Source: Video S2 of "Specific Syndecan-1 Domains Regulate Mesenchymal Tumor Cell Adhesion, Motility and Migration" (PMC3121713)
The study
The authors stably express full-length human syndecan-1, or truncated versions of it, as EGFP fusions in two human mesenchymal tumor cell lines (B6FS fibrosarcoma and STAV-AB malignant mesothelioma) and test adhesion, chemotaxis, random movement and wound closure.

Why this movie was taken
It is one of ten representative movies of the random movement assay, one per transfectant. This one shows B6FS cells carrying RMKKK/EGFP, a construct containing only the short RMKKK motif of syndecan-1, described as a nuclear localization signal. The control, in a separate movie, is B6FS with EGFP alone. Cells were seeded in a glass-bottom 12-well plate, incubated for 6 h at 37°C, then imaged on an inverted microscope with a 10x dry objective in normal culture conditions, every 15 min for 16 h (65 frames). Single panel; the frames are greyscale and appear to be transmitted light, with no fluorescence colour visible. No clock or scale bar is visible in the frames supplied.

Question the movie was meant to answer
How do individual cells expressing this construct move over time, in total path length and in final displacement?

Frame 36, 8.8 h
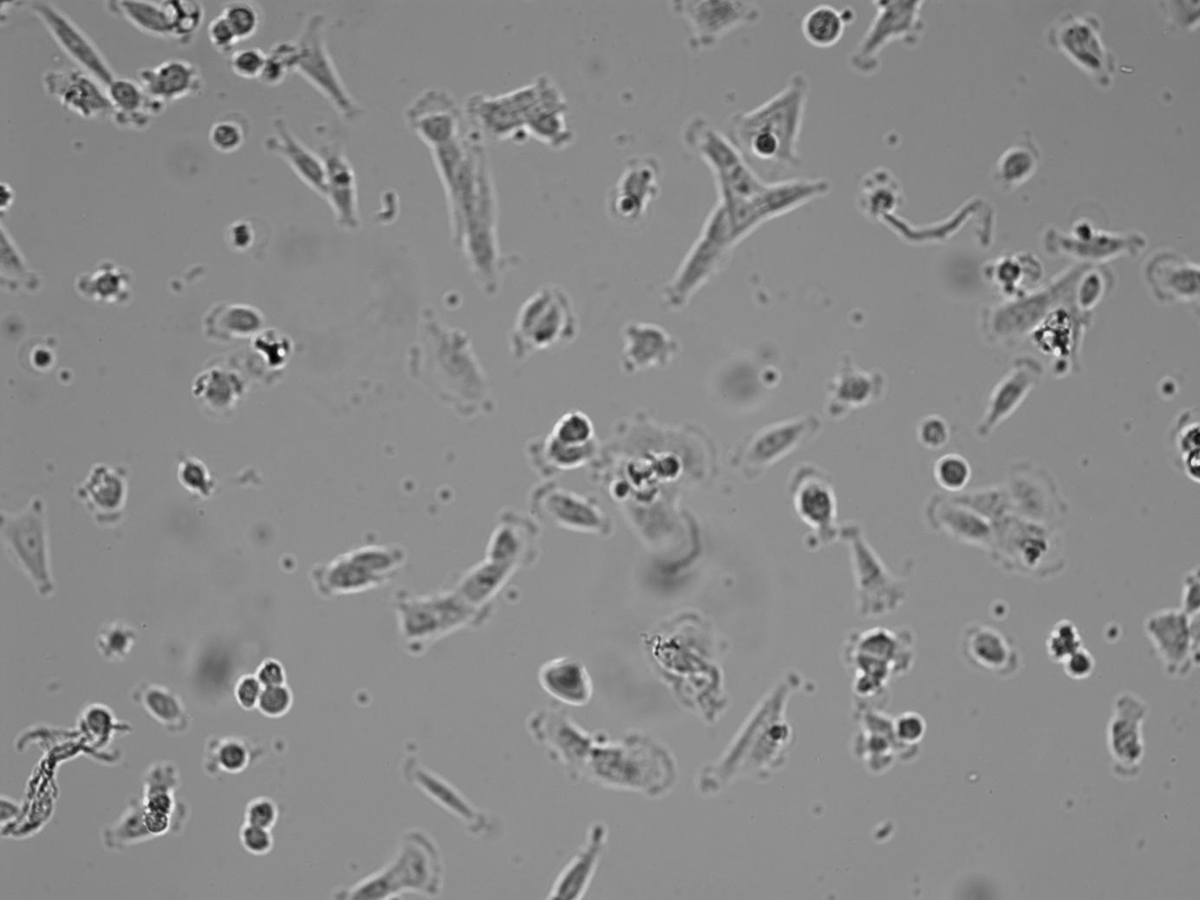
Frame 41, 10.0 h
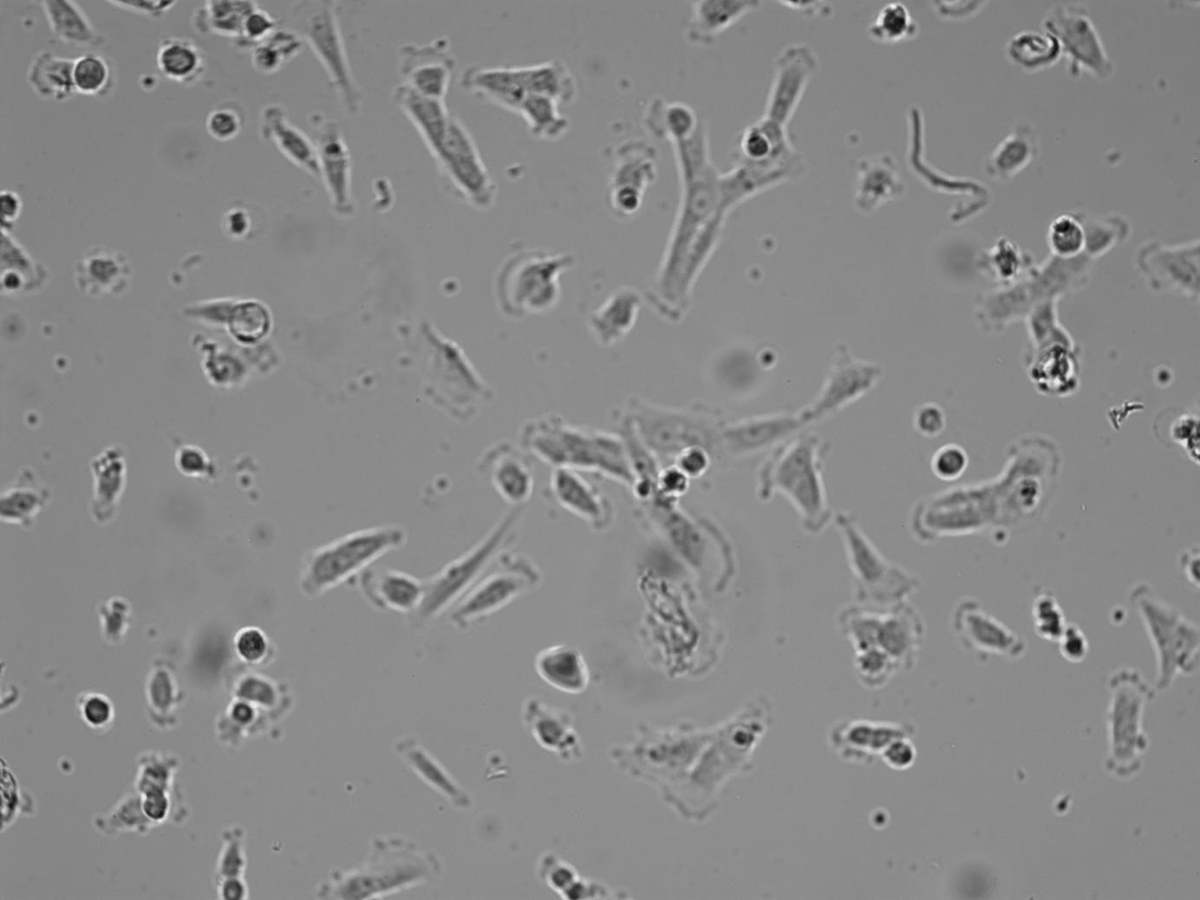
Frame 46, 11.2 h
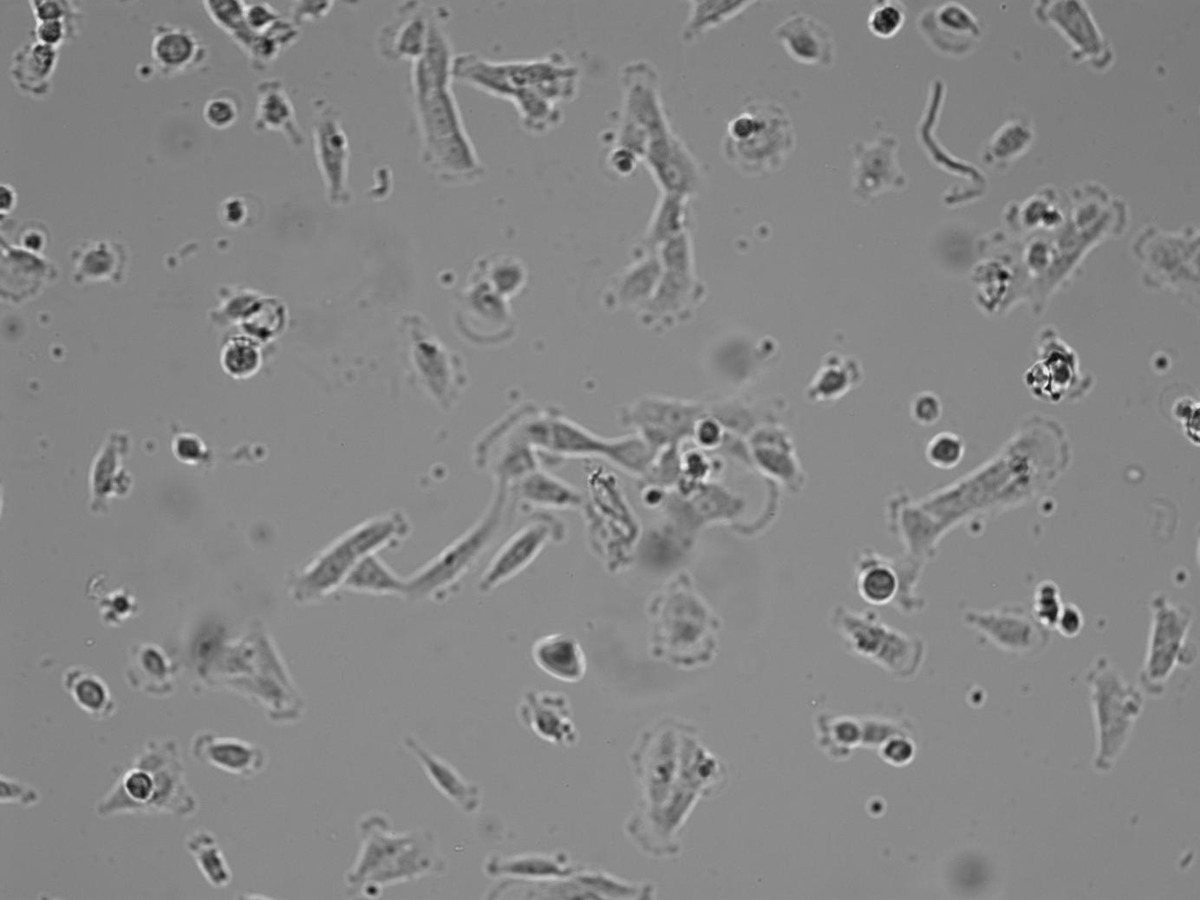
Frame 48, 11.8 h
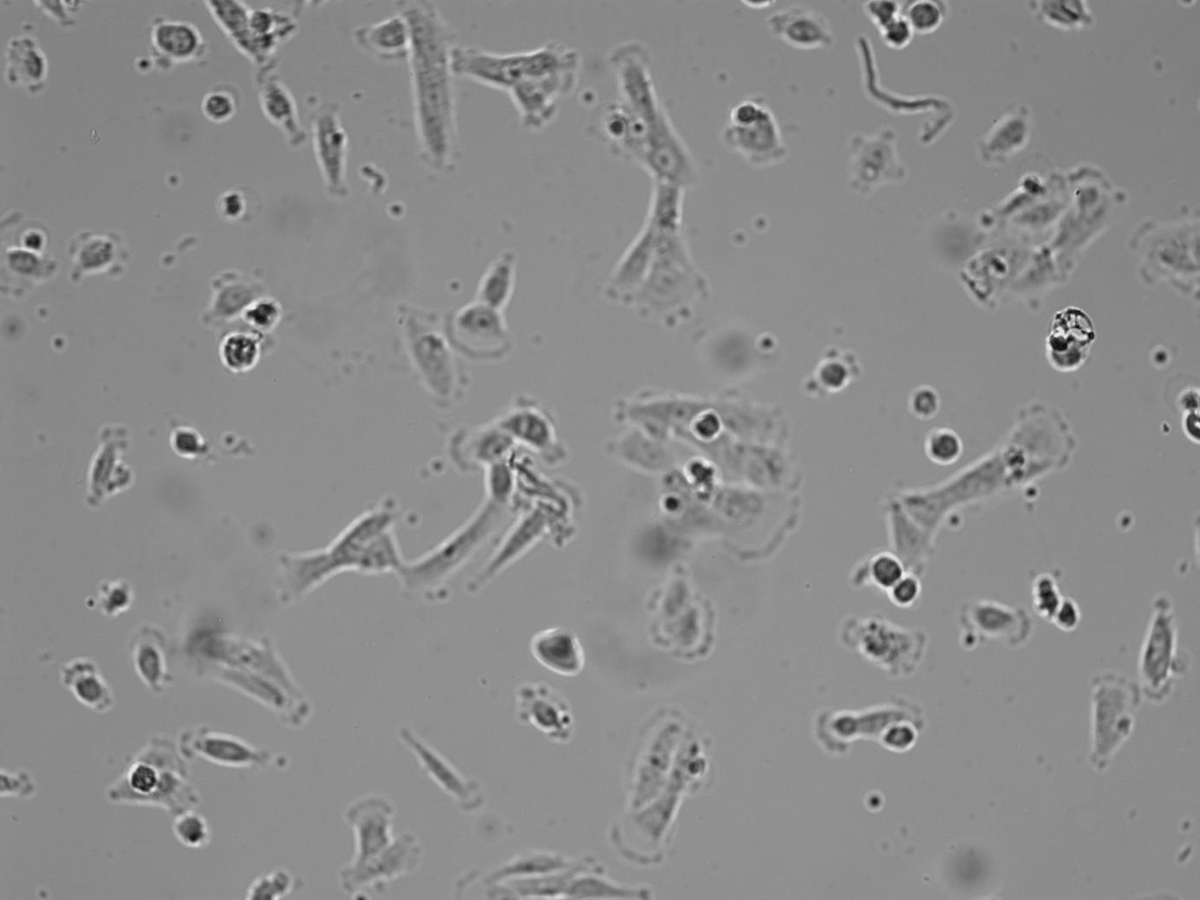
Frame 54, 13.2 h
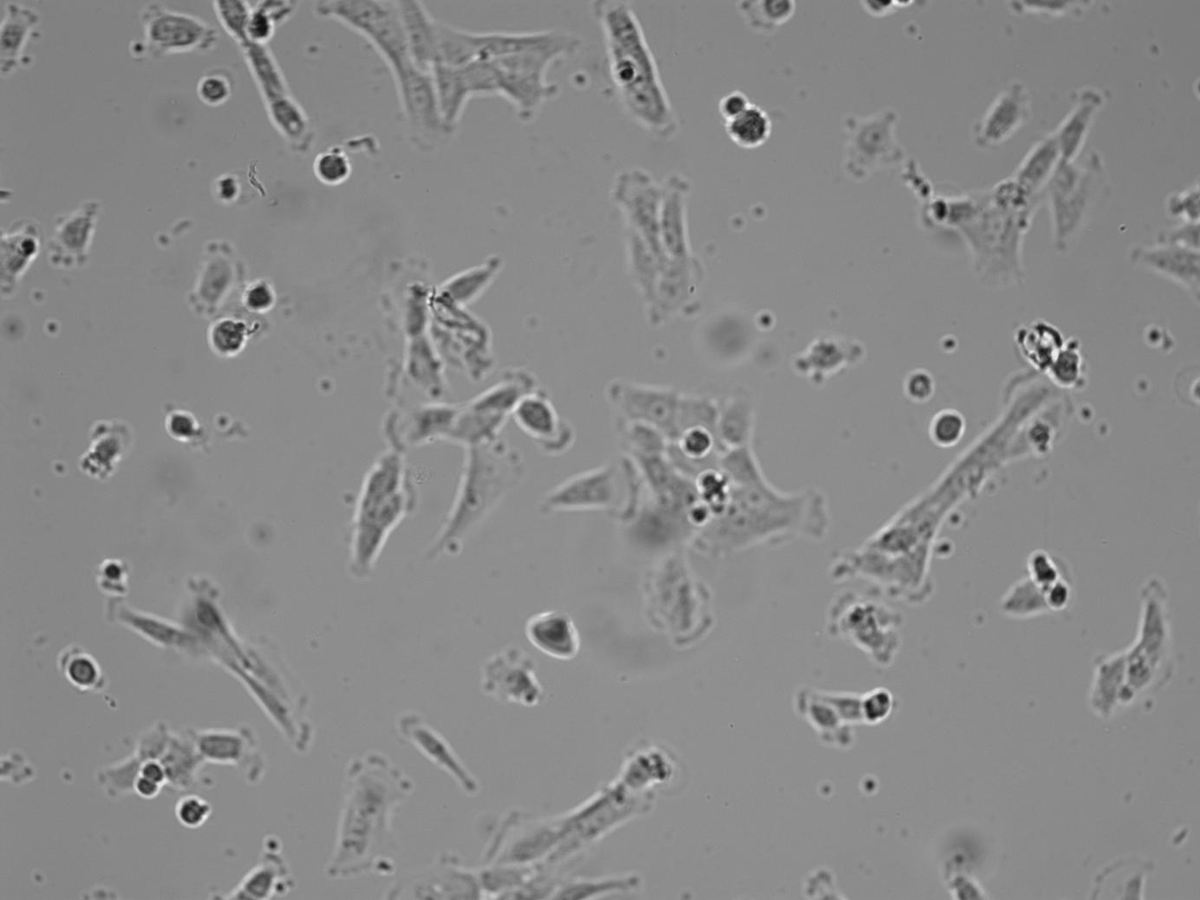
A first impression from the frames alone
The central clump appears to travel behind a persistent fan-led cell, masked by plate drift. My notes said the clump stays put, because it barely moves in the frame. The whole plate drifts, however, and against a smooth triangular body that never changes shape the clump does travel. From 8.8 to about 12.8 h one smooth curved lamella persists on the same side, and its rim gains roughly three and a half to four round-cell diameters (rough estimate from the contact sheets). The granular bodies on the clump shift the same way by about three diameters between 8.0 and 13.5 h. That run is slower than the first crawler's but lasts longer, so persistent travel may be better sustained by a cell in a group. Leader-cell behaviour is known in other mesenchymal and epithelial groups; applying it here is inference. Serial spreading by different cells could give a similar outline.

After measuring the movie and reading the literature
One cell crawls out; clump stays put
After removing a real sideways drift of the plate, one cell at the edge of one tumor-cell clump crawls outward behind a broad front for about three hours while the three neighbouring nuclei that could be followed stay within about a cell's width, so the clump is not shown to be led anywhere.

The first reader proposed that the central clump travels behind a persistent fan-led cell, hidden by plate drift. Tests the claim needs: registration (run), the fan nucleus (run), other clump nuclei (run, n=3, came out against it), the clump centroid (could not be run, because cells merge and leave), and clumped against single persistence (weak, n of one clump).

The drift is real: about 161 px vertical and 45 px horizontal over the movie, with a single inert body agreeing within about 2 px over the relevant frames and a blurred plate mark holding still near the clump.

In the registered frames a cell at the clump's lower edge opens a smooth lamella at frame 36. Its nucleus, read by eye, moves 102 px in 3.5 h, about three round-cell diameters; the better-read part, frames 41 to 50, gives about two. The front swings from down to right, nearly collapses at frames 44-45, and is a narrow tip by frame 52. By frame 60 the outermost front belongs to another cell.

The clump is not shown to follow. None of three traceable clump nuclei moved more than about one diameter net. Two went 19-26 px the fan's way, one about 22 px against it, and the one followed longest turned back. Two were followed only 1.0-1.5 h. A strand detaches on the left and cells join on the right.

The refractile bodies do shift, three of three, and this speaks partly for the first reader: the composite moved over three diameters and stayed there to frame 65. One small body came back 48 px. What they are and what carries them is untested.

The fan cell's 102 px is slightly above the best of 51 separate RMKKK components (98 px), with straightness inside the range of the fastest ones. Given tracking bias and one clump, better persistence in a group is neither shown nor excluded.

In the EGFP control one group-edge cell holds a fan for about six hours, so RMKKK is not required. Broad fans also appear on sampled frames of S3 and S5, including on a cell that looks isolated, so contact with neighbours need not be the cause.

Figure 4 plots only averages of twenty cells per line. The nearest opened paper, PMC2913244, shows large stable free-edge protrusions on border cells of neural crest groups. What remains is one more example, without mechanism: an edge cell crawling out of a rearranging clump. Interest is low.

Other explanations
1. Fan-led travel of the whole clump, about 8%. For: rim, fan nucleus and composite body shift the same way, and the composite stays shifted; N1 and N3 move that way briefly. Against: 0 of 3 clump nuclei exceed about one diameter net, one goes the opposite way, N1 returns, the left strand leaves.
2. Brief tethered pulling of the core, then recoil, about 12%. For: N1 and one small body go out to f52-53 and come back. Against: 2 of 3 bodies do not come back; N2 moves against the fan; neighbours spread and pull too; no force or adhesion read-out.
3. Serial spreading with no persistent fan cell, about 4% for f41-51, where one spotted nucleus is followed. Correct for f56-60.
4. Drift artefact, under 1% after registration.
5. RMKKK-specific behaviour: not supported. The EGFP control has 1 long-lived group-edge fan. Frequencies were not compared, so a quantitative effect is untested.

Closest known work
Nearest opened: PMC2913244 (passages). Neural crest cells at a group's border make large, stable protrusions at the free edge through N-cadherin contact; inner cells do not. Same: a broad outward front on a cell touching neighbours. Different: embryonic cells, molecular tests, real cluster travel toward Sdf1. What is left as new here: only one more example, in B6FS fibrosarcoma, without mechanism.
PMC12822358 (passages): mesenchymal neural crest clusters with polarised front protrusions and rear contractile cables. Different: chemotaxis, and the cluster travels.
PMC9604284 (passages): colony versus within-colony movement in leader/follower mixtures on fibres. Same: the distinction needed here. Different: epithelial/EMT cells.
PMC5721467 (passages): nuclear syndecan-1 in fibrosarcoma; nothing on clump travel in what was read.
PMC7140612 (search abstract only, not opened): mesenchymal leader cells in carcinoma groups.

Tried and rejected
1. Clump outline and centroid: rejected, because cells and debris merge and separate. The centroid test the first reader asked for could therefore not be run; nuclei were used instead.
2. First overlap tracks: merged components and padding dominated; replaced in a check.
3. Clumped versus single persistence: not established. 51 RMKKK tracks of separate components longer than 14 frames gave best 14-frame displacement median 26, 95th percentile 88, maximum 98 px; EGFP n=29, maximum 89 px. The fan cell gives 102 px, so it sits just above every tracked component, which on its face favours the first reader's idea; but it is one cell, partly read through a smudge, and tracks break on contact or fast motion. Its net/path 0.77 (from sparse points, which raises it) lies within 0.58-0.93 for the fastest five RMKKK components.
4. Segmentation cell size (50 px) was inflated by the mask; halo peak 31 px used.
5. My first draft took the return of one small body as the general rule; following the others to f65 showed it is 1 of 3.

